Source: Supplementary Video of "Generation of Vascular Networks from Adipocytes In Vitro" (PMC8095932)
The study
The authors modify the isolation of dedifferentiated fat (DFAT) cells, multipotent cells derived from mature white adipocytes, and test which cell types they become in culture, with particular interest in the endothelial lineage. Adipocytes from subcutaneous fat of C57BL/6J-background mice are pre-incubated for 24 h, washed and kept in a tube of medium. On day 5 the floating adipocytes are removed and the DFAT cells pelleted at the bottom are plated.

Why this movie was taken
It is the live record of the cells during differentiation, alongside still images, gene expression and immunostaining at set days. One panel, greyscale transmitted light, no fluorescent marker visible. The general protocol is 20% FBS/DMEM in 12-well dishes for up to 3 weeks, without passaging or an added inducing agent. Frame interval, total duration, scale and the exact culture day of the first frame are not stated; no clock or scale bar is visible in the frames supplied.

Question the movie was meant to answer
How do the shape, contents and arrangement of DFAT cells change over time in culture, if at all?

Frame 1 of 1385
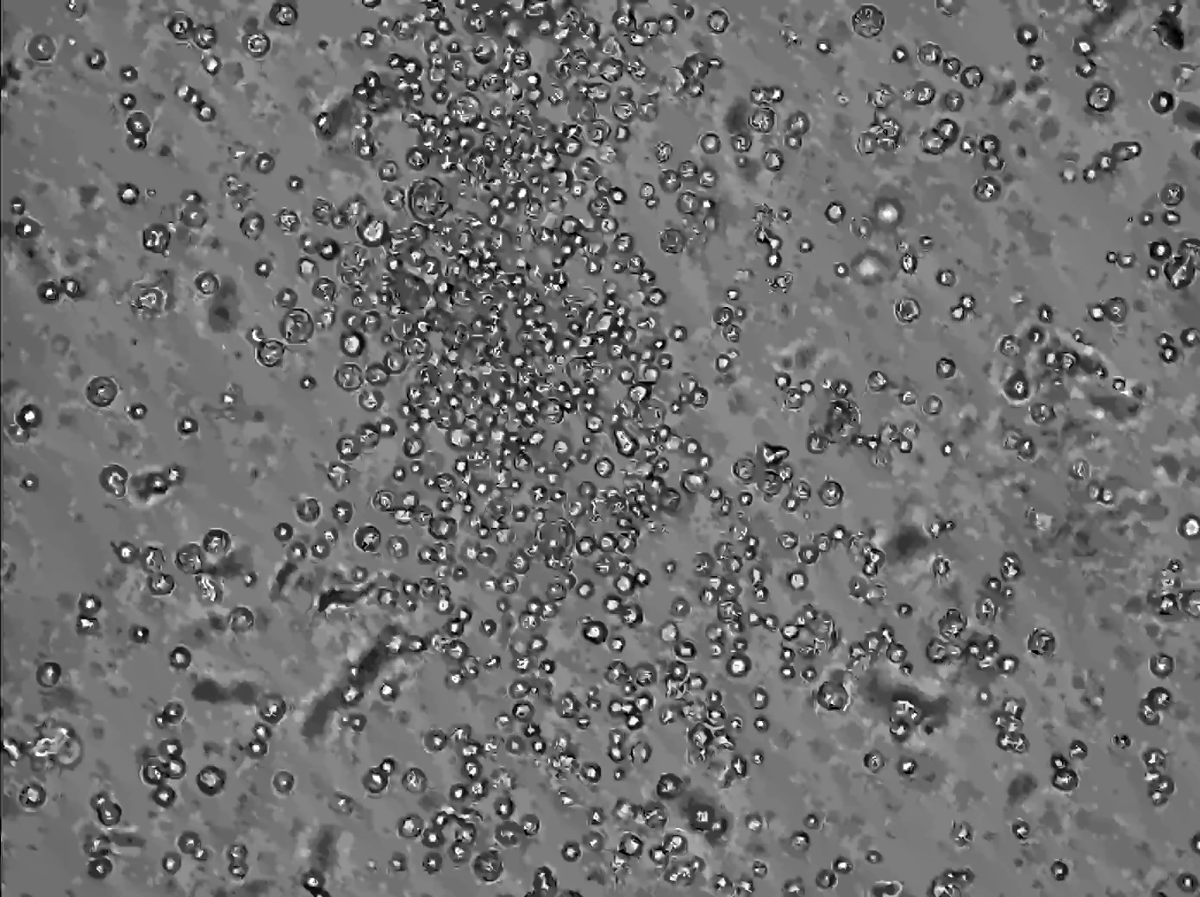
The culture holds cells that sank away from floating mature fat cells. A white adipocyte normally stores triglyceride in one huge droplet, which makes it buoyant and presses its nucleus and thin cytoplasm to the edge. In other work, dedifferentiating adipocytes lose that droplet and switch off fat-storage genes such as those driven by PPARγ, then regain a fibroblast-like shape and the ability to divide. Sinking therefore selects for cells with little lipid, though stromal, endothelial or blood cells carried over from the tissue could sink too, and shape alone cannot separate them. With rich serum and no inducer, the movie asks what these cells become by themselves.

At this point the cells look newly settled. Nearly all are round and refractile, with almost no flattened bodies or processes, so few have built the integrin adhesions and actin-rich protrusions needed to spread. They are crowded in a central patch and sparser around it, which probably reflects where the pellet landed rather than active gathering. Sizes vary widely: many small bright bodies lie among fewer large ones with grainy interiors, which may hold residual lipid droplets or vacuoles. Some of the small bodies could be blood cells, dying cells or free lipid. Viability and lineage cannot be judged yet.

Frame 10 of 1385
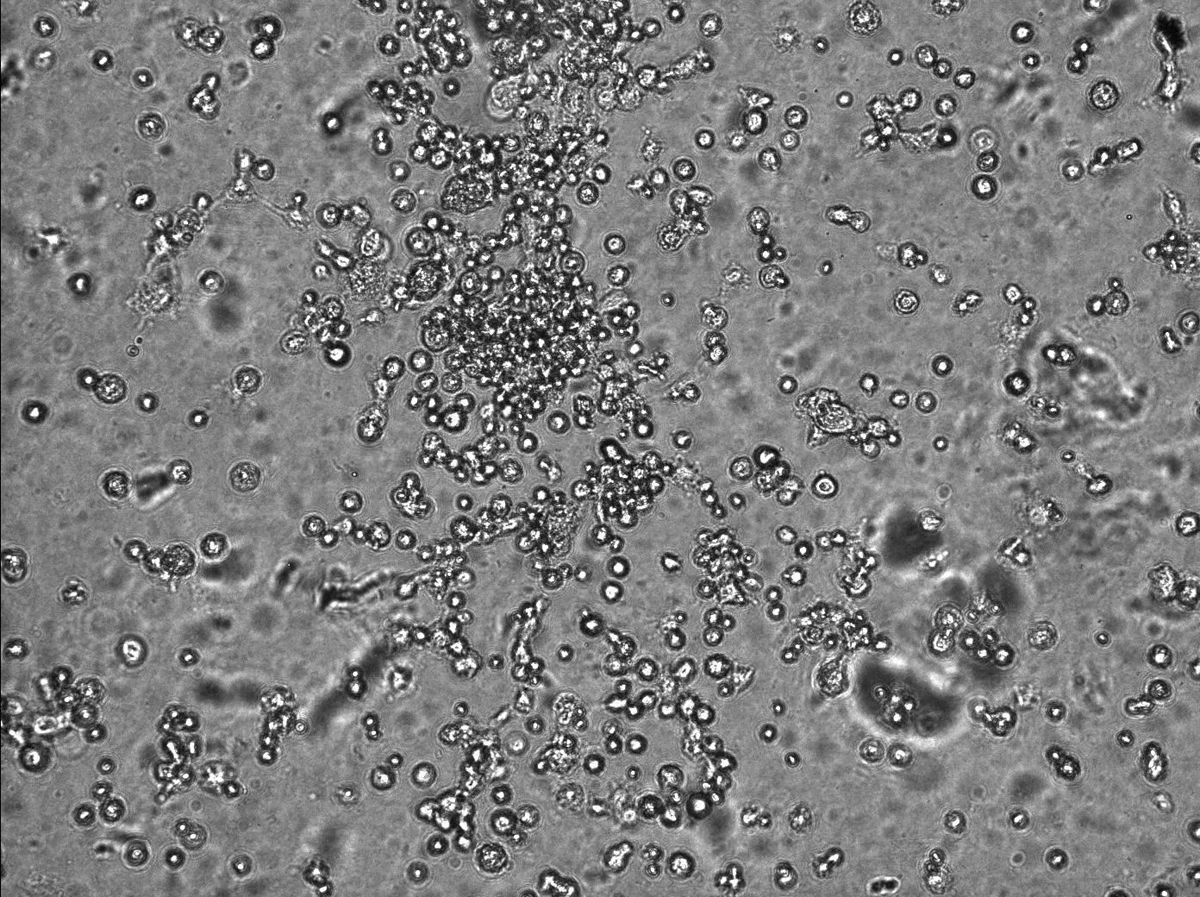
A minority of cells has begun to attach and pull, and the loose settled layer is condensing into clumps. Several larger grainy cells now have angular outlines or thin processes, most clearly a branched cell to the left of the dense patch, which suggests actin-driven protrusion on new integrin adhesions. Small round bodies collect around such cells, while the central band contracts into compact masses with cleared gaps between them. Gathering at many separate foci, while many isolated spheres barely move, argues against simple drift in the medium. The earlier view that crowding reflected only where the pellet landed therefore needs amending: active gathering now adds to it.

Most spheres stay round, so they are probably passive cargo, drawn in by the grainy cells' traction or sticking to one another. Macrophage-like cells collecting dead cells or debris would look similar, but engulfment is not resolved. No lineage is evident yet.

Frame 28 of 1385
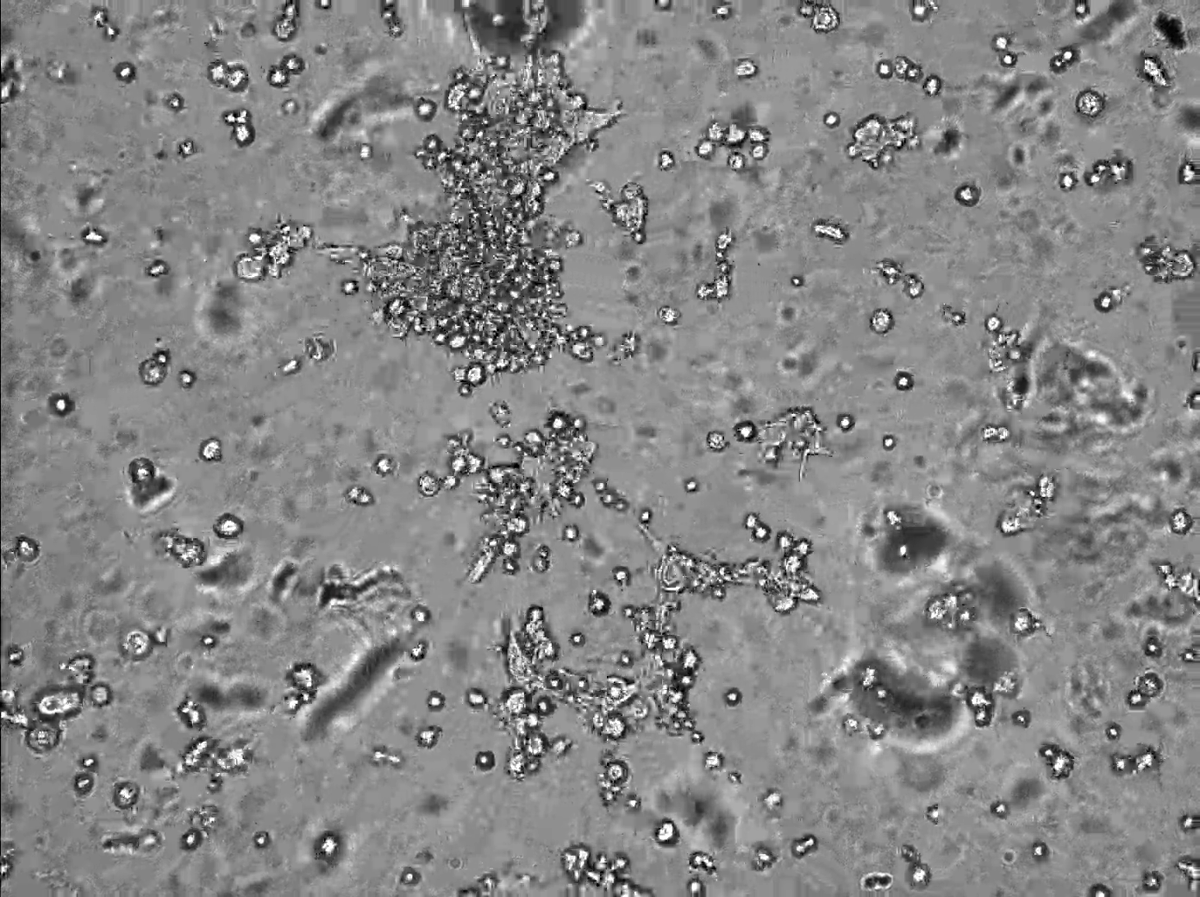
Contraction now dominates: the attached cells are pulling the loose central layer into tight aggregates faster than they spread over the dish. The band tears into a compact upper mass and separate lower clusters. The gap between them opens early and then widens more slowly, as expected when actomyosin tension exceeds the weak grip of round cells on the plastic. Pointed, flattened cells at the mass's edges, including a broad triangular one at its upper right, are probably anchors supplying that pull. Fixed background objects stay put while the cells converge, which strengthens the case for active gathering over drift.

Below, elongated cells now join small clusters into chains. Their straight, stretched look suggests bridges under tension; such strands are not evidence of endothelial tubes, because fibroblast-like cells or macrophages could make them too. Many isolated spheres remain round, so attachment is still selective. Single-cell borders inside the mass are blurred by crowding and video compression, so fusion, engulfment and death cannot be judged there.

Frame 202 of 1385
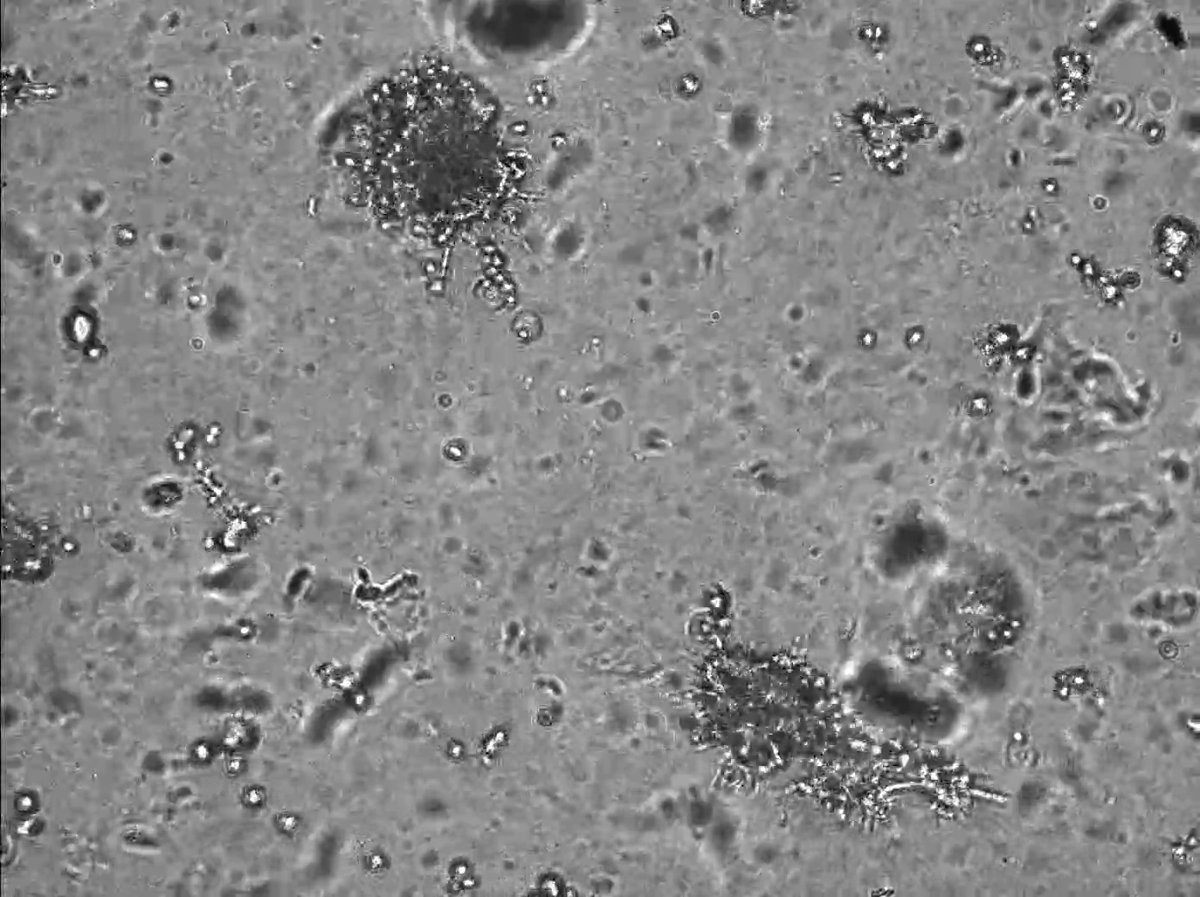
The cells have gone from tearing a layer apart to building compact, three-dimensional aggregates that fuse with one another. The lower clusters and chains collapse early into two clumps, then into one rounded spheroid, while the upper mass also rounds up. Such rounding is expected when cell–cell adhesion, probably through cadherins, and cortical actomyosin tension outcompete grip on the plastic. The dark cores probably reflect thicker packing; they do not show death.

A slower second phase follows: edge cells lengthen into spikes, and elongated cells bridge the lower spheroid to a neighbouring spiky cluster. The spheroid then stretches and shifts toward that cluster until they form one elongated aggregate, which supports traction along the bridge. Fewer free spheres remain, so capture probably continues, though some may have drifted away.

The earlier chains were therefore transient contractile links, and the proposed triangular anchor did not hold its position. Lineage remains open: stromal, endothelial or macrophage-like cells could all aggregate.

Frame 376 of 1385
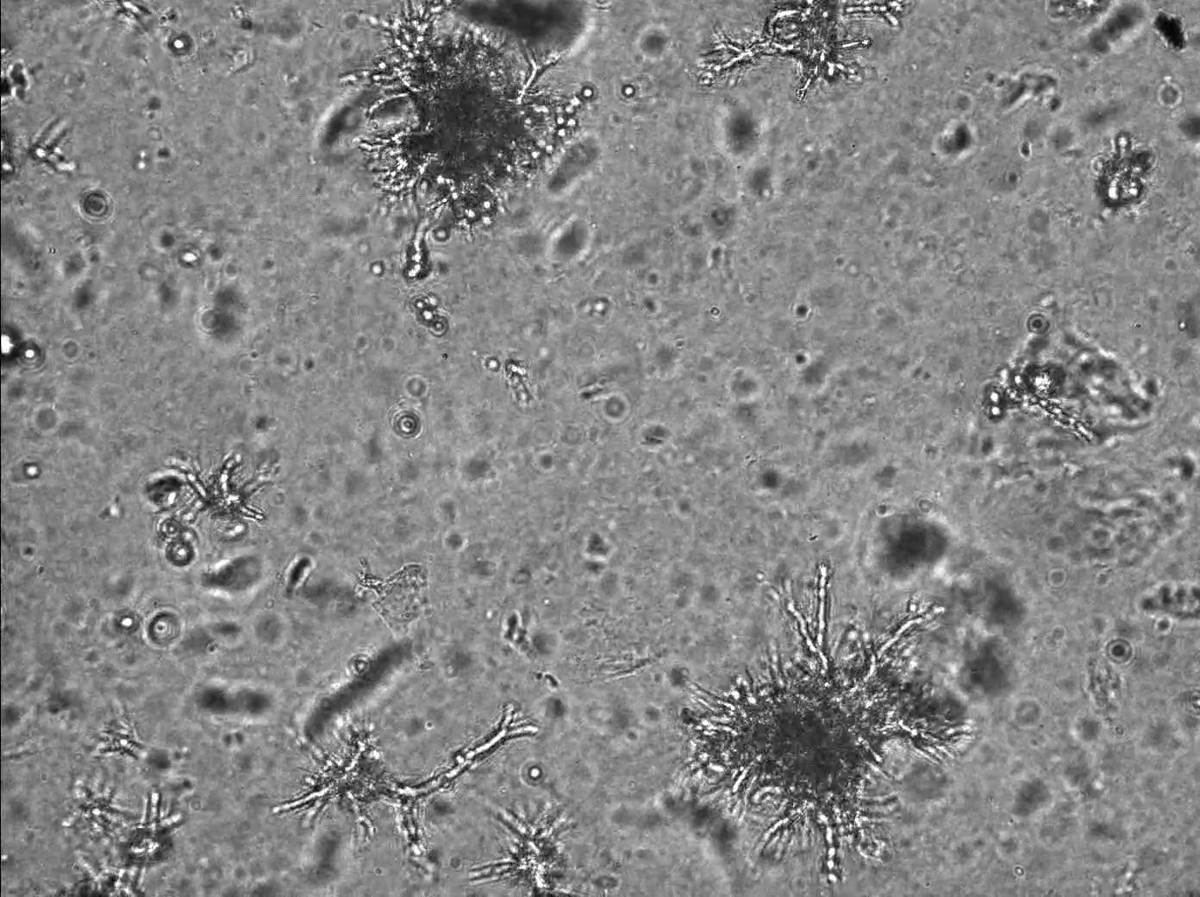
The balance is shifting from pulling in to reaching out: the aggregates keep their compact cores but now extend multicellular, branching strands. The elongated lower aggregate first rounds up, finishing the fusion, and only then becomes a star. Its strands lengthen in two ways. One tip nearly holds its place while the core draws away, as if anchored to the dish, whereas another moves outward, which suggests cells crawling from the core with leaders at the front, probably by actin protrusion and new integrin adhesions. Small clusters elsewhere change in the same way, so this does not require a large mass.

Joining continues through the strands: near the bottom, a separate branched group links to a spiky cluster and becomes its long forked arm. Not every branch is therefore a true outgrowth.

Endothelial spheroids sprout similarly in other work, but so can stromal cells. No lumen is resolved, so these strands support organised motility, not lineage. Fewer loose spheres remain, but whether they joined, spread or drifted off is unclear, as is any role for division.

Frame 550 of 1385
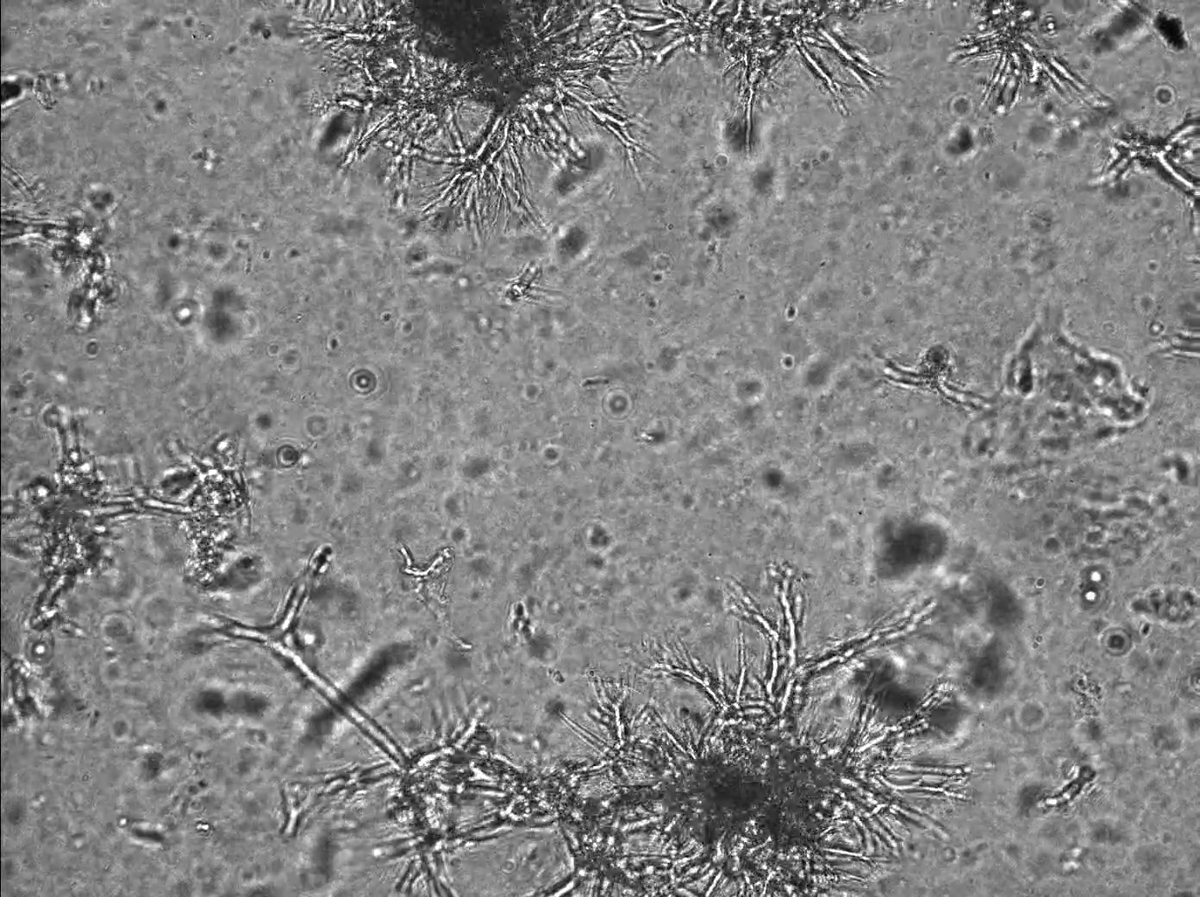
The separate aggregates are joining into a contractile network, so reaching out and pulling in now work as one cycle, rather than the first replacing the second as I suggested earlier. Strands from the lower star and its two spiky neighbours meet first. A further cluster then joins through a thin bridge, and the bridges shorten and thicken. The outer cluster is hauled inward while its far forked tip nearly holds its place, stretching that arm into a long straight strand: strong evidence of tension between an adhesive anchor and, probably, actomyosin contraction. The star's core shifts toward its partners too, so the pull is mutual.

Other strands keep branching, and some lengthen and then retract, so their tips are probably exploratory. The upper mass fans out and links to its neighbour, and clusters at the left connect as well. More strand material appears, but division cannot be separated from spreading or arrivals from outside the field. The network resembles endothelial cords, but stromal cells can form similar ones and no lumen is resolved.

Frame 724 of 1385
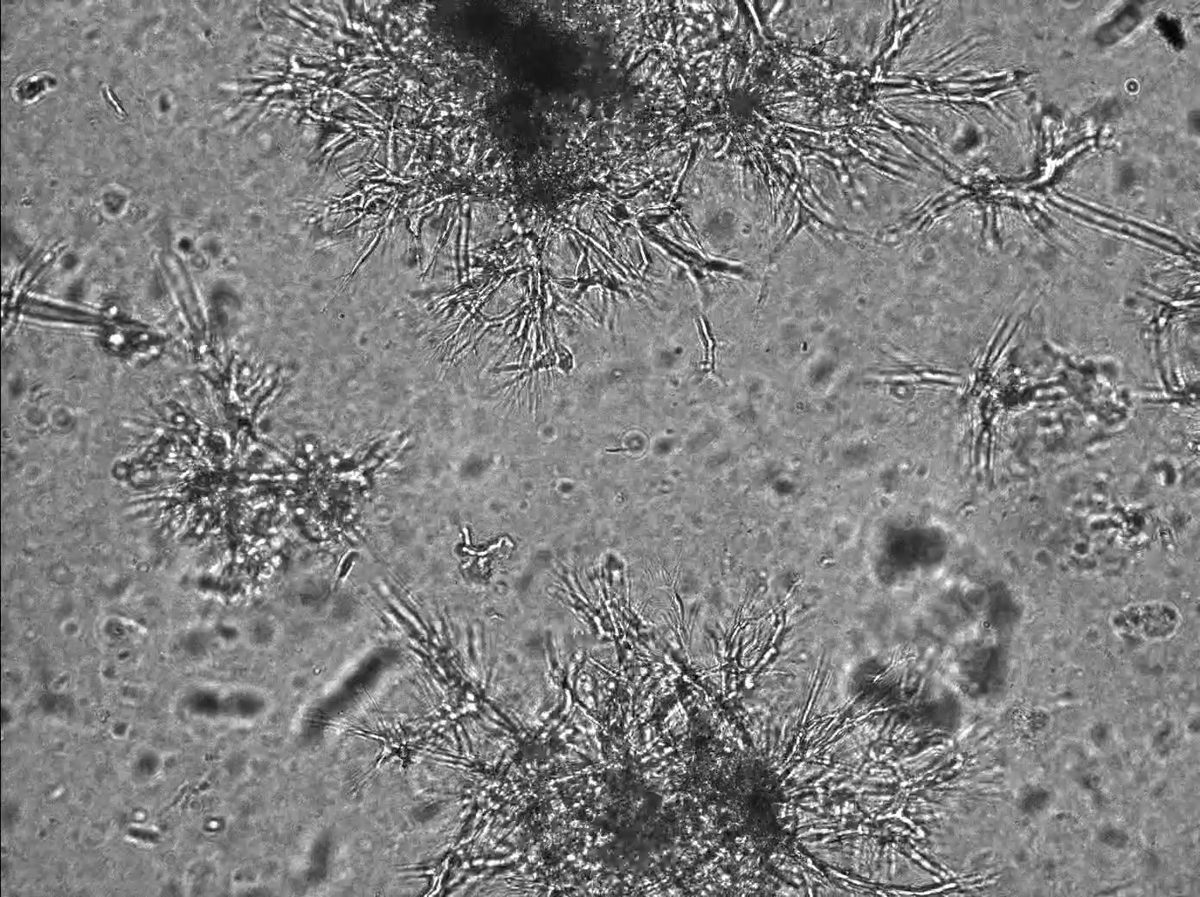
The network keeps coarsening: bridges draw neighbouring clusters into larger aggregates while cells at their margins keep advancing. The outer lower cluster is absorbed into the star, whose dense centre broadens into two dark regions. The forked arm loses its fork and shortens, while a small elongated piece seems to stay where one branch ended. Its anchorage was therefore temporary, probably because tension exceeded adhesion. At the left, linked clusters merge into one star and move away from the field edge, still tied by a straight strand to material above.

The upper mass grows differently: its branching front advances and catches a small isolated cluster, while fine-grained, dense tissue fills in behind the tips. This probably combines migration, crowding and proliferation, although no divisions are resolved and its core also shifts into view. Expansion now outweighs contraction there. The branches still resemble stromal or endothelial sprouts, without a visible lumen to identify vessels.

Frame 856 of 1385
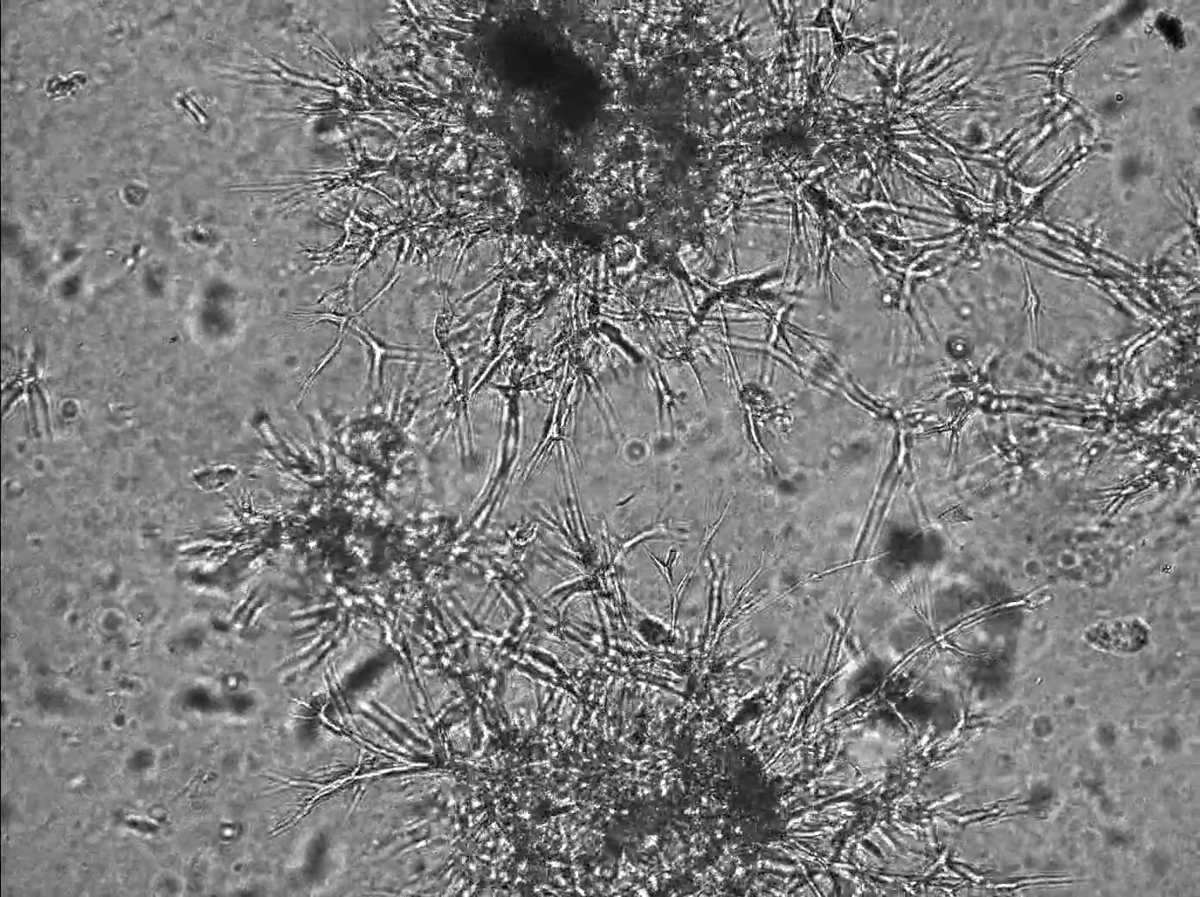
The aggregates are now joining into one connected mesh: outgrowing strands make contact first, and tension then rearranges the bodies behind them. The left star meets an arm of the lower star early. Around then its strand toward the upper left disappears, and the star shifts toward its new partner while the link broadens. This fits a tug-of-war in which the old tether failed, so that strand was no lasting anchor. Later, the upper mass sends strands across the gap to the left star's arm, where a bridge thickens, and others reach toward the lower star. On the right, a cluster becomes the hub linking upper mass and lower star.

Y-shaped junctions around open spaces probably reflect balanced pulls among elongated cells. Tips also extend into empty areas, so chance contact could explain joining without a chemical attractant. Endothelial networks form similar meshes in other work, as can stromal cells; the gaps are cell-free spaces between strands, not lumens.

